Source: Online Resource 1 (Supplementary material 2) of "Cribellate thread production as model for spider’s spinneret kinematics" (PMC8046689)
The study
The authors film the spinning apparatus of the grey house spider, Badumna longinqua, and describe how each part can move. It has three pairs of spinnerets (anterior lateral, posterior median, posterior lateral) and the cribellum, a flat, spigot-bearing spinning plate lying anterior to them.

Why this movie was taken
It records general mobility outside thread production. The spider was anaesthetised with diethyl ether and its body and legs held with pins. Single panel, ordinary light, no stain or marker, Keyence high-speed microscope. The opisthosoma (abdomen) fills the left and centre, with the spinning apparatus near its right end. The paper gives 60-250 frames per second for such recordings; this movie's exact rate and playback speed are not stated, and no clock is printed. Scale bar 500 µm. Individual spinnerets are not labelled.

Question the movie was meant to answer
Which movements can the spinnerets and cribellum make, and in which directions?

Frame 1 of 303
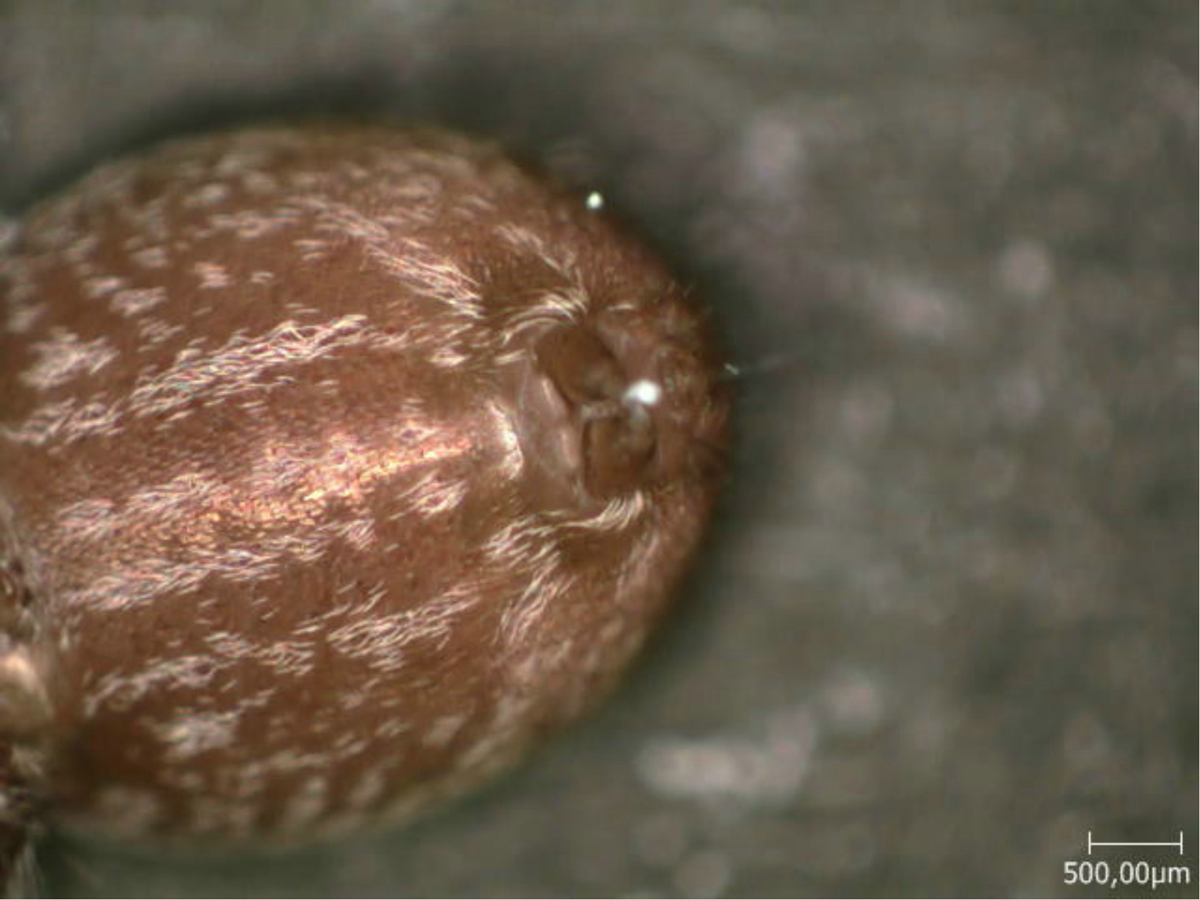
The spinning apparatus of this spider sits closed at the rear of the underside of the abdomen, its spinnerets drawn together. Spinnerets are jointed, movable appendages whose spigots are the outlets of silk glands inside the abdomen. In spiders generally, muscles swing and retract them, and haemolymph pressure probably helps extend them. The cribellum works differently: its many tiny spigots release nanofibres that the calamistrum, a comb on each fourth leg, normally draws out, while the spinnerets supply and bring together the thread's other fibres. With the legs pinned, that combing is excluded, so the recording can probe what the spinnerets and plate do by themselves, presumably through spontaneous or reflex activity under light ether anaesthesia.

Two stout, dark, sclerotised lobes lean toward the midline with their tips nearly touching; from their size and forward position they are probably the anterior lateral spinnerets. The pale, smooth band just in front of them, bordered by hairs, is probably the cribellum or includes it. The posterior pairs cannot be told apart, and are probably folded behind or between the front pair. The bright spot near the tips could be silk, fluid or glare. This compact posture is the baseline for judging later movement; one frame cannot show whether muscles are actively holding it.

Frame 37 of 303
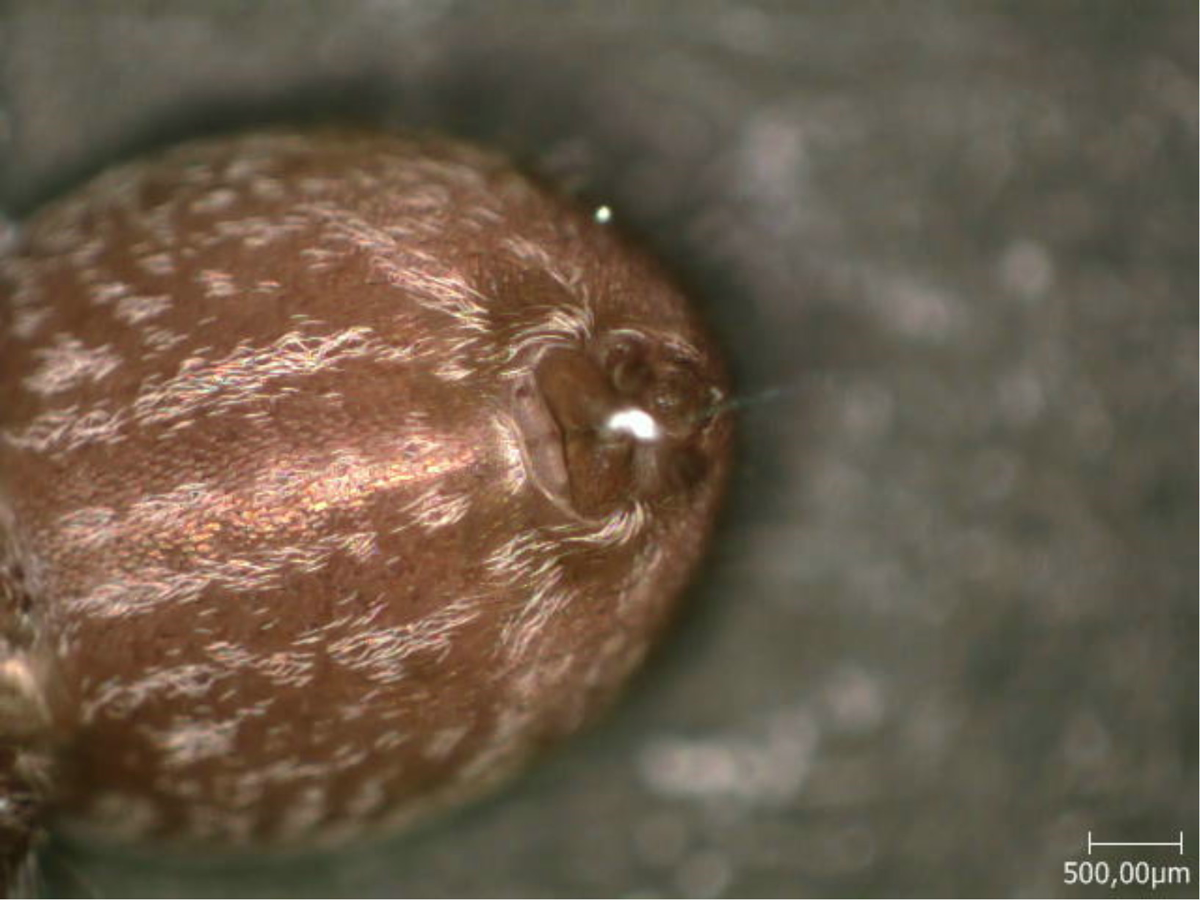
The spinning apparatus leaves its resting posture in two steps, so light anaesthesia has not silenced the muscles that move it. First the probable anterior lateral pair parts, mainly because one spinneret swings sideways while its partner stays almost still, exposing pale tissue. A bright strand flashes between the bright spot and the tip of the swinging spinneret, so the spot is probably silk, or silk-coated, bridging the front tips and drawn taut as they part. The pair then closes to a straight seam while its bases advance by about 0.1 mm relative to the abdominal wall. Behind it a dark rounded tip on one side, already visible while the pair was open, swings in toward the front pair; its counterpart stays farther back. These are probably posterior spinnerets seen nearly end-on, though which pair is uncertain. Muscles on each side probably drive both steps.

The cribellum moves too. Two narrow bars in line, split at the midline, flash at the rear edge of the pale band as the bases advance, jump forward by about 0.1 mm, then dull into broader faces. In the same study's recording of thread production, a similar split plate shines where the combing leg passes, so the cribellum is probably this strip, with softer cuticle in front. It probably slides and tilts, perhaps passively as the spinneret bases move.

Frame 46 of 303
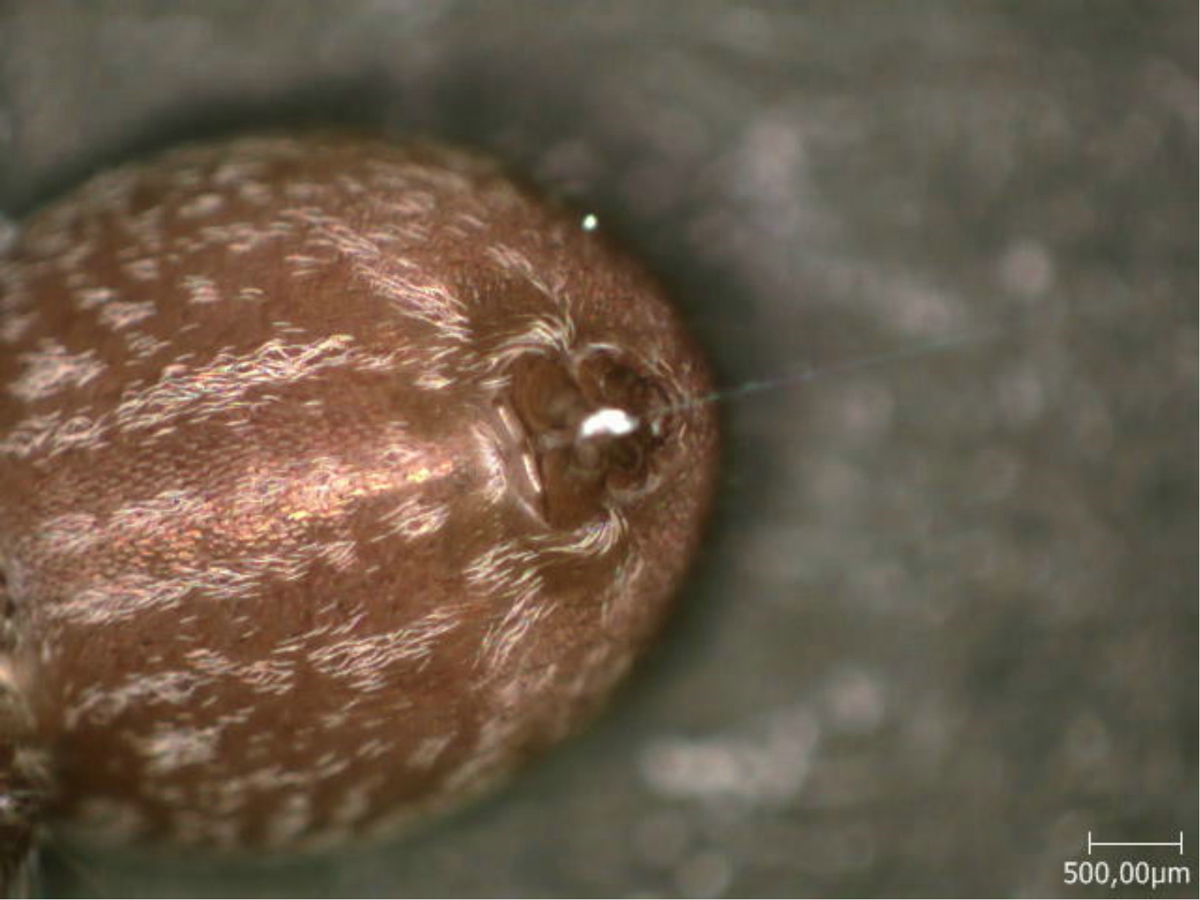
The front spinnerets open again, so parting and closing is a repeatable movement. The two probable anterior lateral spinnerets swing away from the midline early in the interval, replacing their straight seam with a cleft of pale tissue, and stay apart. The dark tips behind them shift too, first showing on both sides, then gathering into a compact cluster. The posterior spinnerets are therefore probably folding inward while the front pair stays open, which suggests that the pairs can be moved separately by their own muscles.

The two bars of the probable cribellum brighten as the front pair parts and remain bright. This recurrence strengthens the idea of a divided plate tilting with the spinneret bases, but cannot separate passive coupling from the plate's own muscles. The abdomen shifts slightly forward, mostly after the bars have brightened, so that shift alone is unlikely to explain them.

A fine line runs back from near the bright spot, across the rear spinnerets and beyond the abdomen; it is probably silk. Its longer visible length may reflect changed tension or lighting rather than new spinning.

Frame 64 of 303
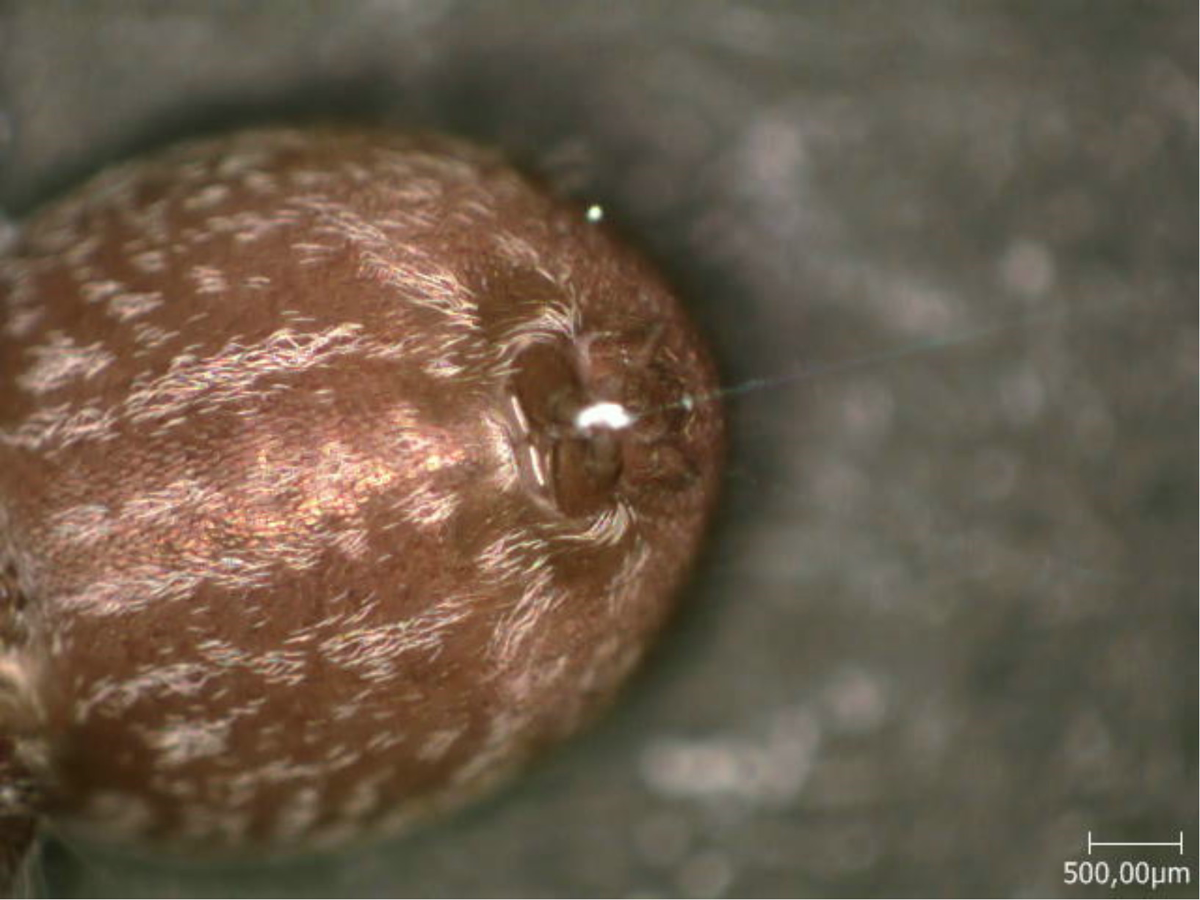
The spinning apparatus now reverses part of its last movement: the posterior spinnerets unfold rearward while the probable anterior lateral pair draws back toward the midline. The rear group goes first, its compact dark cluster loosening into a paler folded limb on one side and, on the other, a slender pointed tip directed sideways within the abdomen's outline. Such a tapered tip suggests a posterior lateral spinneret splaying outward. The front lobes follow, narrowing the cleft of pale tissue, and one turns so that its rounded end shows. This resembles the earlier closing, when a rear tip also became clearer, so front closing and rear movement may be a linked pattern. Opposing muscles probably swing the two groups, perhaps with haemolymph pressure helping the rear pairs extend.

The two bars of the probable cribellum stay visible, although one dims briefly midway. They faded at the previous closing, so plate tilt may not simply follow front spinneret position; incomplete closure or the abdomen's sideways rocking and return could also explain the difference. The probable silk line still runs back from the bright spot across the posterior group, with no clear sign of new spinning.

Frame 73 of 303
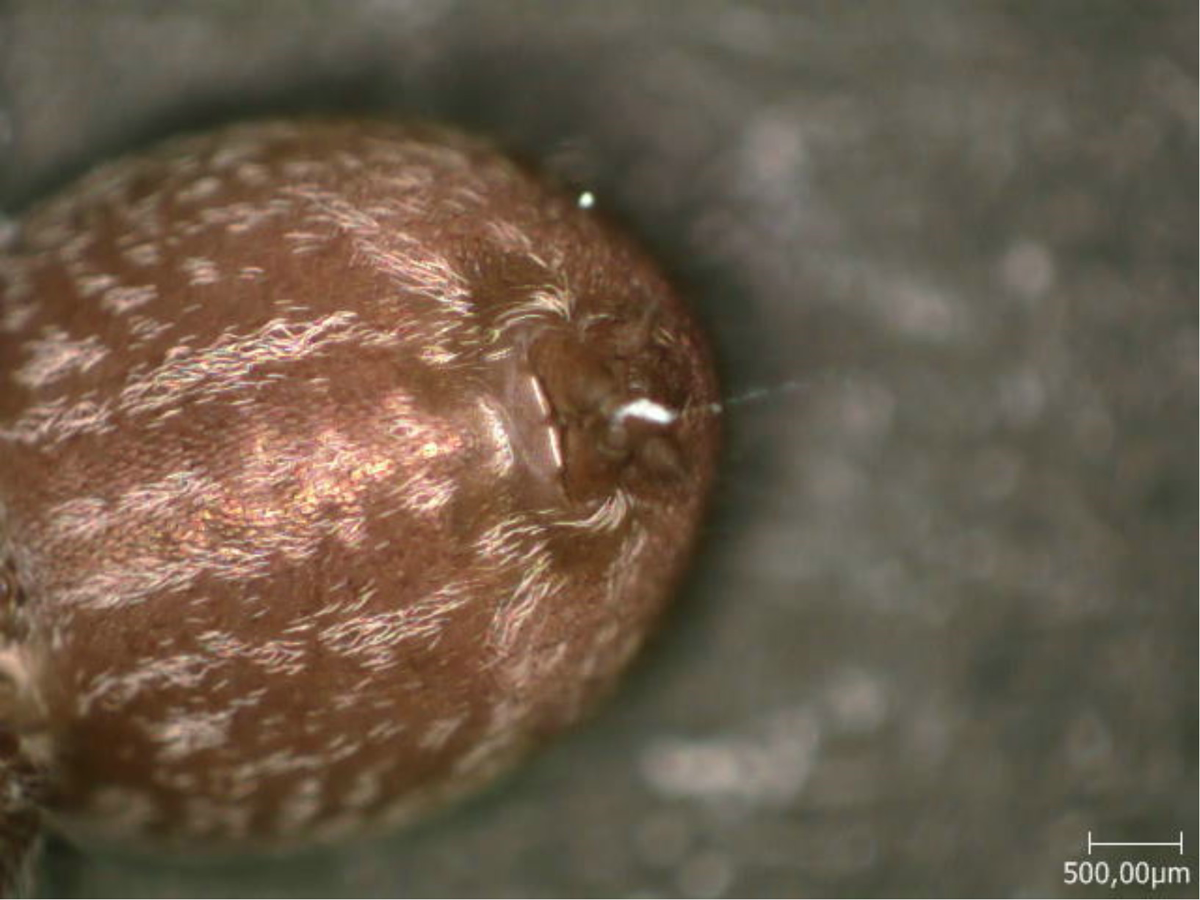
One posterior spinneret now swings out while its partner hardly changes. It unfolds as a long, two-part, pale-tipped appendage reaching just past the abdomen's outline, then within a frame or two flips to point toward the viewer, the ventral side, where it remains in view, foreshortened and out of focus. Its length and lateral position make it probably a posterior lateral spinneret. On the other side the pointed tip stays splayed within the outline, so muscles on each side can probably act separately; haemolymph pressure alone, shared between both sides, would not easily explain this.

The probable anterior lateral pair stays nearly closed, but its bases slide rearward by about 0.1 mm, starting while the limb is still unfolding. Front and rear groups therefore move in the same stretch of time rather than strictly alternating.

The probable cribellum slides rearward with the bases, by roughly 0.1 to 0.15 mm relative to the abdominal wall, widening the pale band in front. Its two bars dull during the slide, then brighten again while the bases are still moving rearward. The plate can therefore shift as well as tilt, probably dragged by the spinneret bases as soft cuticle in front unfolds, but its reflection does not follow their direction in a simple way.

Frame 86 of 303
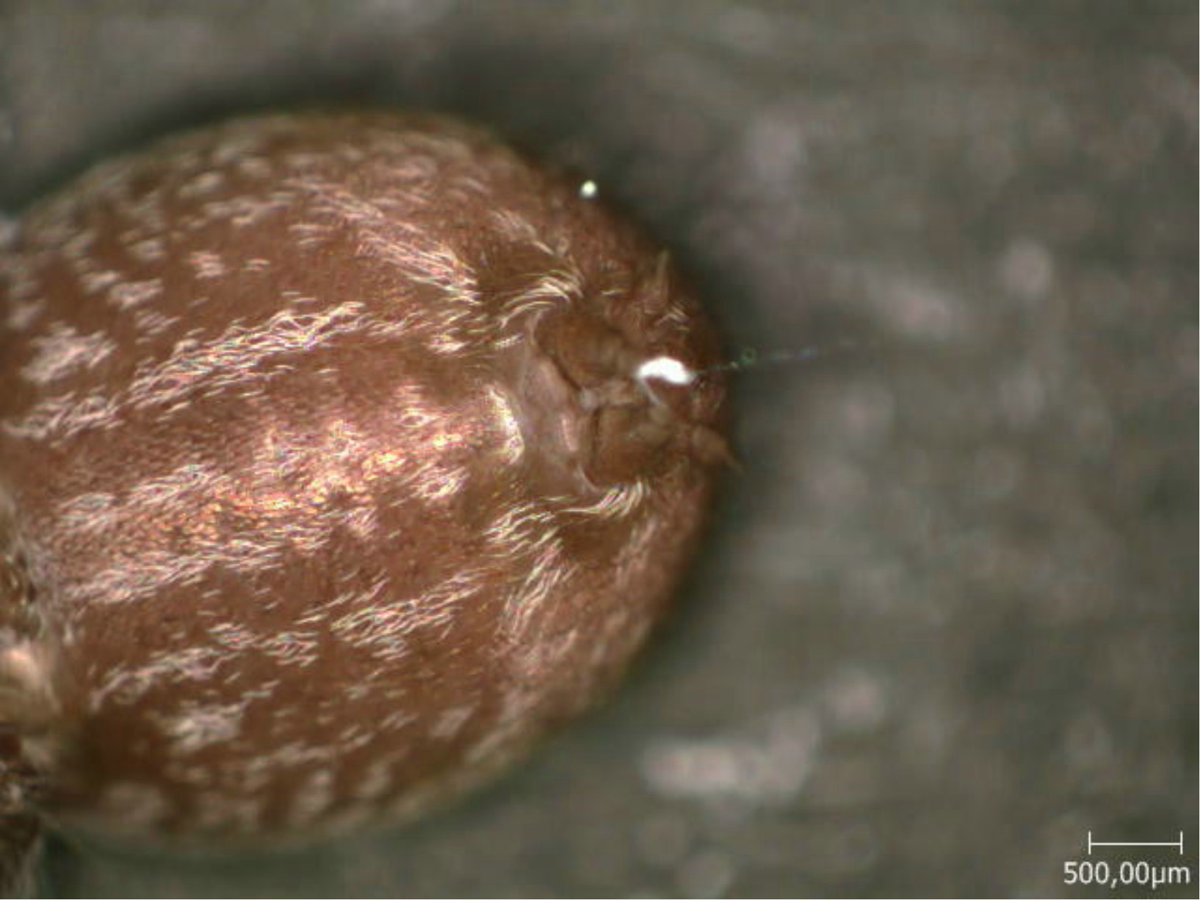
Both probable posterior lateral spinnerets now splay outward, one after the other. The first turns out again early and stays out, its pointed tip beyond the abdomen's outline; its partner, already splayed but short of the outline, rises on the opposite side only late in the interval. The two sides can therefore extend together, but with a lag. Shared haemolymph pressure may help push both out, while muscles on each side probably set when each is released, so the earlier one-sided swing need not mean that pressure is unimportant.

The bases of the probable anterior lateral pair slide farther rearward, by up to about 0.1 mm on one side, and a narrow pale cleft opens at the midline. Front parting with rear spreading weakens the simple alternation suggested earlier and favours separate control of the pairs.

The probable cribellum's two bars are still bright when the first limb is out. They fade afterwards, as the front bases slide back and the cleft opens, which fits a plate tilting with those bases better than with the rear limb, although the abdomen also swings slightly. The probable silk line and the bright spot at its base shift sideways together, so the spot probably lies on a moving spinneret or its silk; new spinning is not evident.

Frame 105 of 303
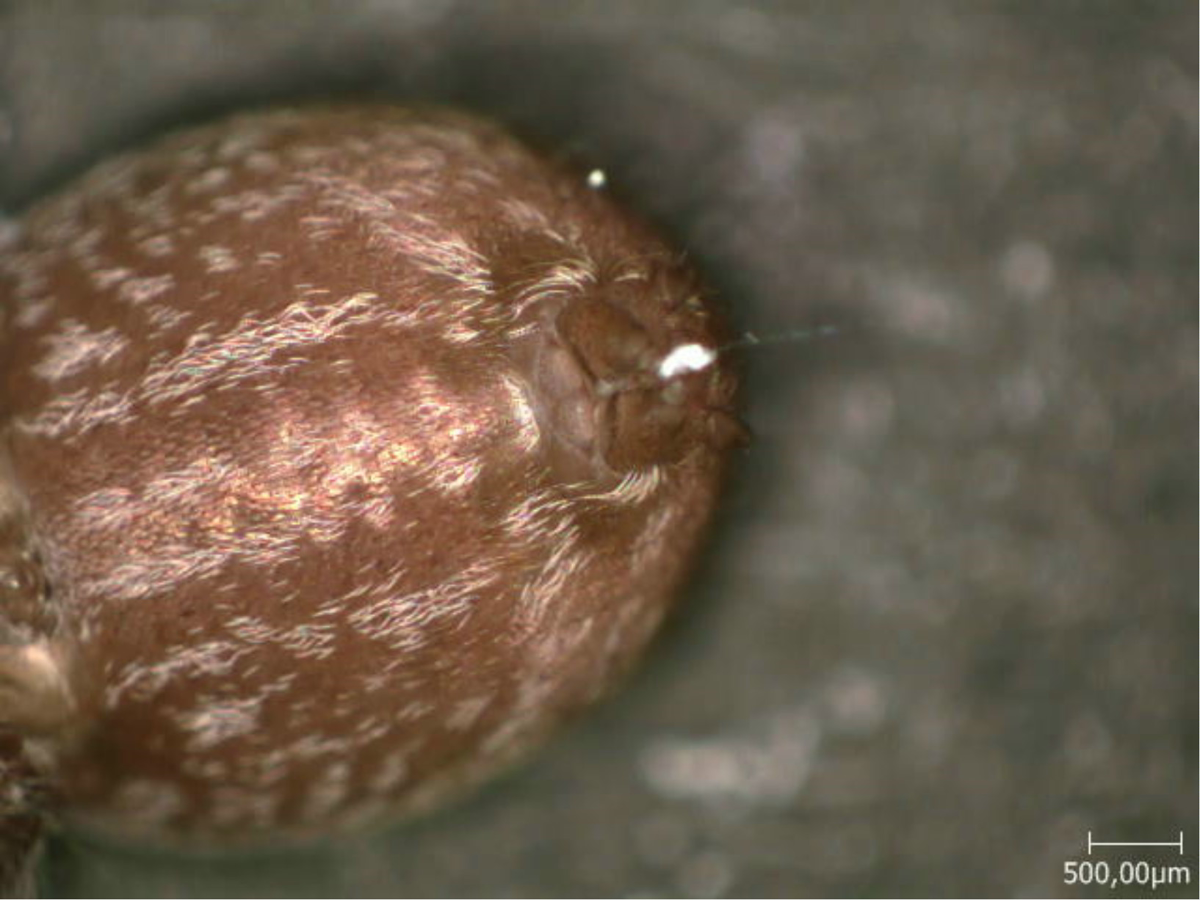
The two sides of the spinning apparatus come apart again: the probable posterior lateral spinneret that rose last extends a little further, then folds back below the abdomen's outline, while its partner stays out. If shared haemolymph pressure alone were falling, both limbs should sag, so the folding limb is probably withdrawn by muscles on its own side.

The probable anterior lateral pair first parts more widely, exposing pale tissue. A fine pale strand stretches from the bright spot to the tip of the spinneret on the other side of the cleft, and shortens as the cleft narrows. It is probably silk bridging the front tips, drawn out by their parting, much as in the first parting. As the posterior limb retracts, the pair closes to a narrow seam and its bases move forward by roughly 0.05 to 0.1 mm relative to the abdominal wall, then slide back to about where they began, with the seam loosening slightly.

The two halves of the probable cribellum brighten during the forward shift and fade as the bases return. The plate's tilt therefore seems to follow the bases' fore-and-aft position more closely than midline parting, which favours passive coupling, although late abdominal movement also changes the lighting. The probable silk line trailing behind shows no clear new spinning.

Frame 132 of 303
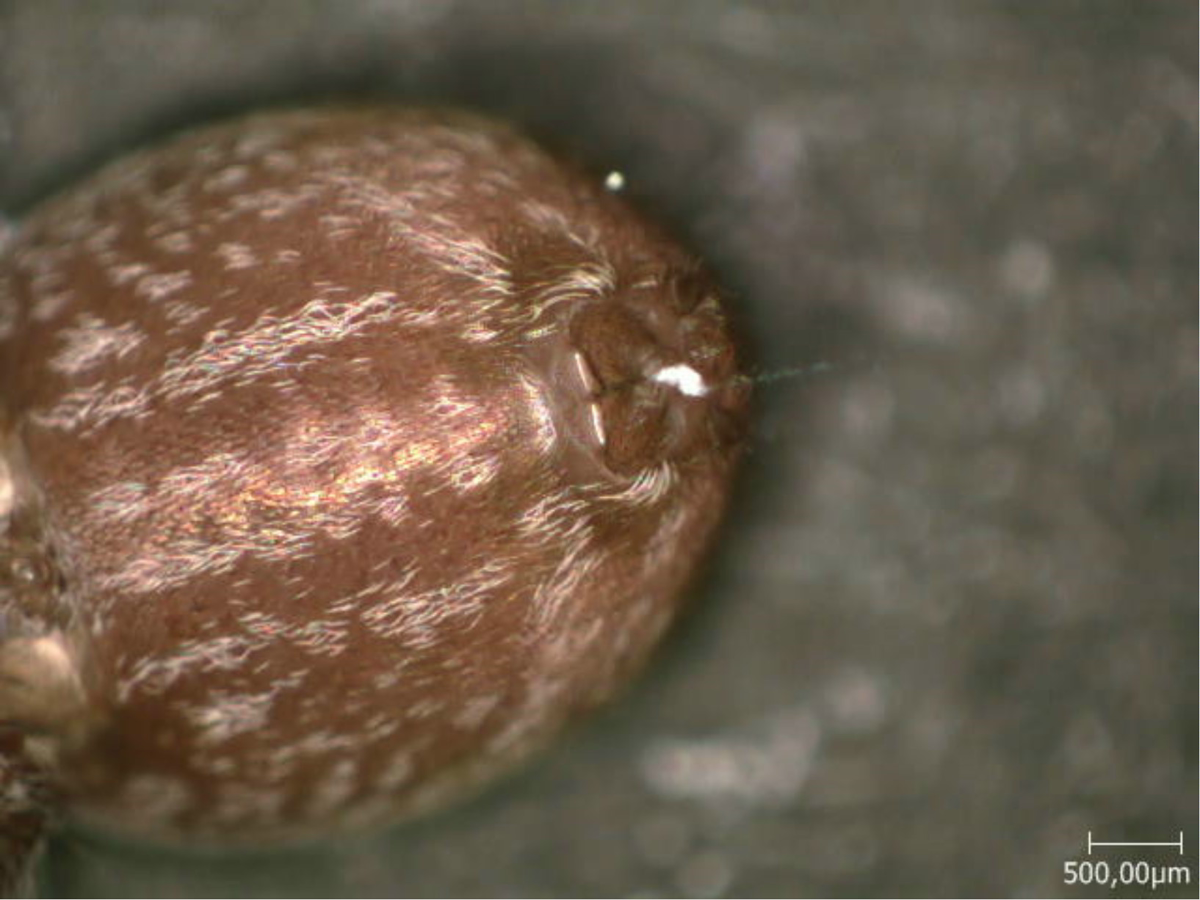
The spinning apparatus holds one posture for most of this interval, then changes abruptly. The probable posterior lateral spinneret on one side stays extended and the front pair stays slightly parted, so an extended limb can be held for a while. Sustained muscle tone probably does this, perhaps with steady haemolymph pressure.

In the last third, the probable anterior lateral pair swings in to a narrow midline seam and its bases shift forward by about 0.1 mm relative to the abdominal wall, narrowing the pale band in front. The extended posterior limb folds below the abdomen's outline by the end, so front closing and rear withdrawal again go together, probably as one coordinated contraction.

The two bars of the probable cribellum flash on with this shift and stay bright while the bases remain mostly forward. Because the abdomen drifts only gradually throughout, its movement alone poorly explains so sudden a change. This strengthens the case that the plate tilts with the spinneret bases, but does not exclude muscles of its own. The probable silk line shows no clear new spinning.

